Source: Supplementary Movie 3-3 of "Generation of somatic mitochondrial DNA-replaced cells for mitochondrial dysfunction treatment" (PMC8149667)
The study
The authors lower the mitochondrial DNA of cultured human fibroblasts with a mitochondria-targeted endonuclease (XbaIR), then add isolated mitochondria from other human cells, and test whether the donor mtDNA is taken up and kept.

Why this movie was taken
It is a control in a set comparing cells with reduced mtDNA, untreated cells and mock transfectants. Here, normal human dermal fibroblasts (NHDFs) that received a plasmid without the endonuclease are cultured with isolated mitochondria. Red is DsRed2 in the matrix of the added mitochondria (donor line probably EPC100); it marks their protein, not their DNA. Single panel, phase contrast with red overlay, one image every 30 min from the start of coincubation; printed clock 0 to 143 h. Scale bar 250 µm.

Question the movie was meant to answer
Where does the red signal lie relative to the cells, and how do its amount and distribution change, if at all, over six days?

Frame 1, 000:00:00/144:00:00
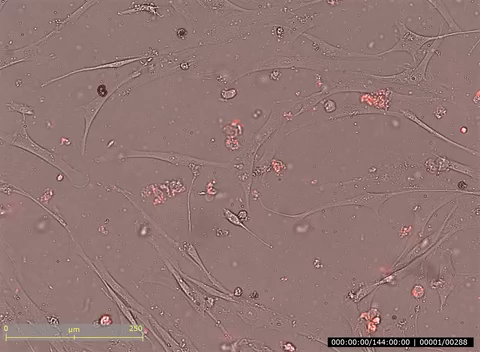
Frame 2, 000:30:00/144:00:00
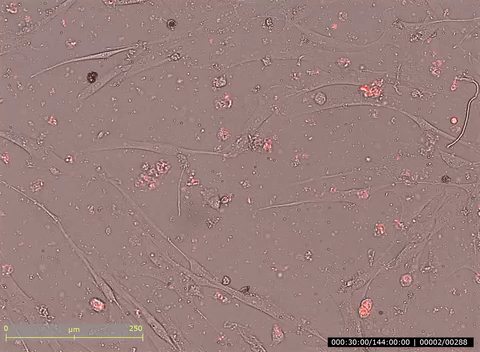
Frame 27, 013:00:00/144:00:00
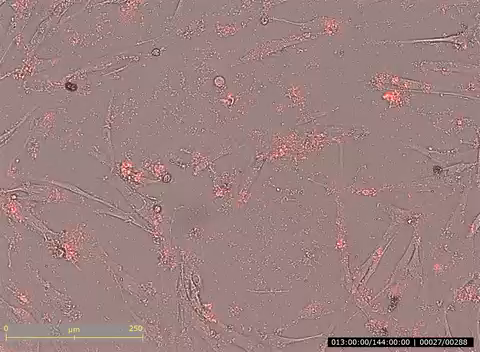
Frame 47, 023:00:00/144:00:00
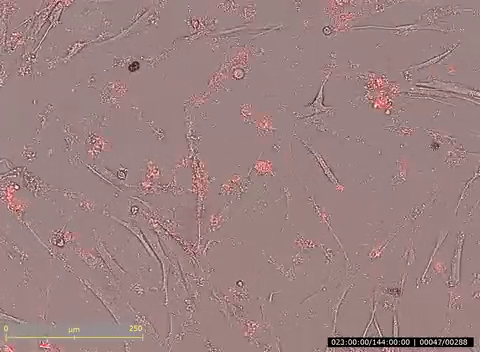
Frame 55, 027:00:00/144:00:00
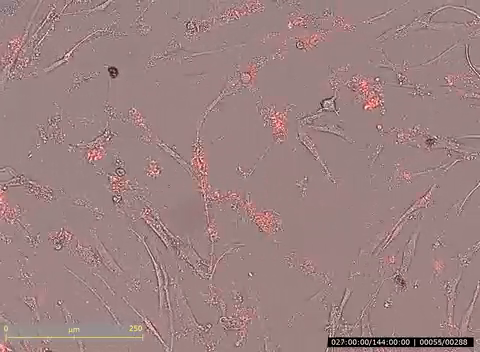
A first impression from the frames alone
Some of the first DsRed2 objects are cell-sized with smooth outlines, so whole or partly broken donor cells may have been added with the isolated mitochondria. Seen: most donor clumps are ragged and granular at 0 to 0.5 h, but a few labelled objects are about 25 µm across with a smooth rim, the size of a rounded cell. The notes report that one two-lobed body lost its form by 2.5 h, and by 12 to 13 h labelled granular fields lie nearby. Known: an isolation can leave unbroken cells or cell ghosts, and a living donor cell could attach, make DsRed2 and carry donor mtDNA without any transfer. Inference: loss of the smooth form could be lysis, dispersal or a donor cell spreading. The background does not mention this, and it would weaken both the persistence of label and any bulk mtDNA result. The resolution cannot tell a cell from a compact aggregate or a dead recipient carrying label.

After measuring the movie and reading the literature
Cell-sized red bodies among added mitochondria, origin unproven
Four smooth, roughly cell-sized red bodies are present when isolated mitochondria are added to fibroblasts, and three of them lose their rounded form within three hours, but nothing in the film shows whether they are donor cells, and the paper's own DNA typing of patient-cell cultures found no lasting donor cells.

Origin comes first: nothing in this file can show whether the bodies are donor cells. There is no nuclear or membrane marker and no plate of the preparation alone. Why it matters: purified mitochondria may carry unbroken cells, and a living donor cell would bring its own nucleus, red protein and mtDNA without transfer.

The objects are real. In one field of one movie, four smooth red bodies stand out from the ragged clumps. Three could be outlined at 0.5 h: 28 x 22, 34 x 26 and 41 x 25 µm, like two unlabelled round bodies nearby at 27 x 22 and 22 x 18 µm. The largest was a cluster of 3-4 pieces half an hour earlier.

Three of four lose at least 30% of their phase relief by 3 h. I added a control: only 2 of 13 other red objects and 10 of 52 unlabelled sites do so, so general image decay is not the cause. This is weak support, as the four were picked by eye. Only one clearly flattens with its label kept (89%); another keeps 69%, the two-lobed body 33%, and the fourth stays round. A faint spreading edge at lower left does not beat chance at 2 and 2.5 h and is marginal at 3 h. Compression then hides everything until about 10 h.

None of three sister movies shows smooth red bodies, though one has granular aggregates as large.

At least one carried-over donor cell or large fragment is my leading reading at about 40%. Labelled rounded recipients (32%) and compact aggregates (25%) are close rivals.

The wider worry is mostly answered by the paper. File counting makes this probably Movie 4, patient 7S fibroblasts with reduced mtDNA. Its 79 h step matches the medium change on the 7S plot, while the 69.5 h steps of MOESM10 and 11 match that on the NHDF plot, if clock zero is day 7. For 7S MirC the paper shows STR profiles unlike EPC100 at PDL10 and PDL50 and no TERT band. Red area falls late in the film, noisily and across a focus step. Lasting donor outgrowth is about 3%.

The hazard is already in print: rare un-lysed donor cells gave persistent dsRed colonies, and whole cells regrew from a filtered preparation. What is left is a possible, unproven early view of it.

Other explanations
(a) Rounded, dying or re-attaching recipient cells carrying or coated with donor mitochondria, about 32%. For: unlabelled round bodies of the same size lie in the field. Against: strong label at the first image leaves little time for loading (the true delay before frame 1 is unknown).
(b) Compact mitochondrial aggregates given a smooth outline by focus and compression, about 25%. For: the two-lobed body forms from 3-4 pieces within 30 min and loses two thirds of its local red; MOESM10 has granular aggregates as large; frame 1 differs in focus and colour. Against: refractile rim; 11 of 13 other red objects in this field keep their texture.
(c) Imaging artefact only, under 3%: bodies recur in consecutive frames with matching phase and red.
Rivals for the change of form: settling and spreading, lysis or blebbing (vesicles at lower left, 1.5-2.5 h), dispersal, or for the two-lobed body uptake by or spreading over the touching fibroblast, along which red extends at 2-2.5 h (partly chroma smear). Not separable here.

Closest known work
Nearest: PMC7864630 (opened by passages), eLife 2021. Same: DsRed-labelled isolated mitochondria, needle lysis and low-speed clearing, 'rare un-lysed donor cells' giving rare persistent dsRed colonies. Differs: HEK293T donor, found as colonies (data not shown), and three plated preparations gave no growth. Left as new: only a time-lapse of labelled cell-sized bodies in the first 3 h, of unproven origin.
PMC10426050 (opened by passages): whole cell contaminants in filtered HEK293 mitochondria; the preparation alone began to repopulate the well after 8 days. Differs: filtration, no early time-lapse.
PMC4190914 (opened by passages): source of the isolation protocol, with the same two 400 x g spins.
PMC4868981, PMC5634993 (search abstracts only): uptake of isolated mitochondria; not about contaminants.

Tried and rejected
Automatic body detection missed the two-lobed and lower-left bodies in frame 2, so its counts are not used as absence tests; seeded outlines used instead. Spreading halo: not above the null at 2 and 2.5 h, marginal at 3 h. A heavier version returned no output. 'Flattening with label kept' as a general rule: narrowed to 1 of 4 clearly. Texture control added: supports a real change of form, weakly. Spread, uniformly red, dividing cells later: none recognised in the cropped region viewed, limited by compression. Linking the bodies to the 12-13 h granular fields: not possible.

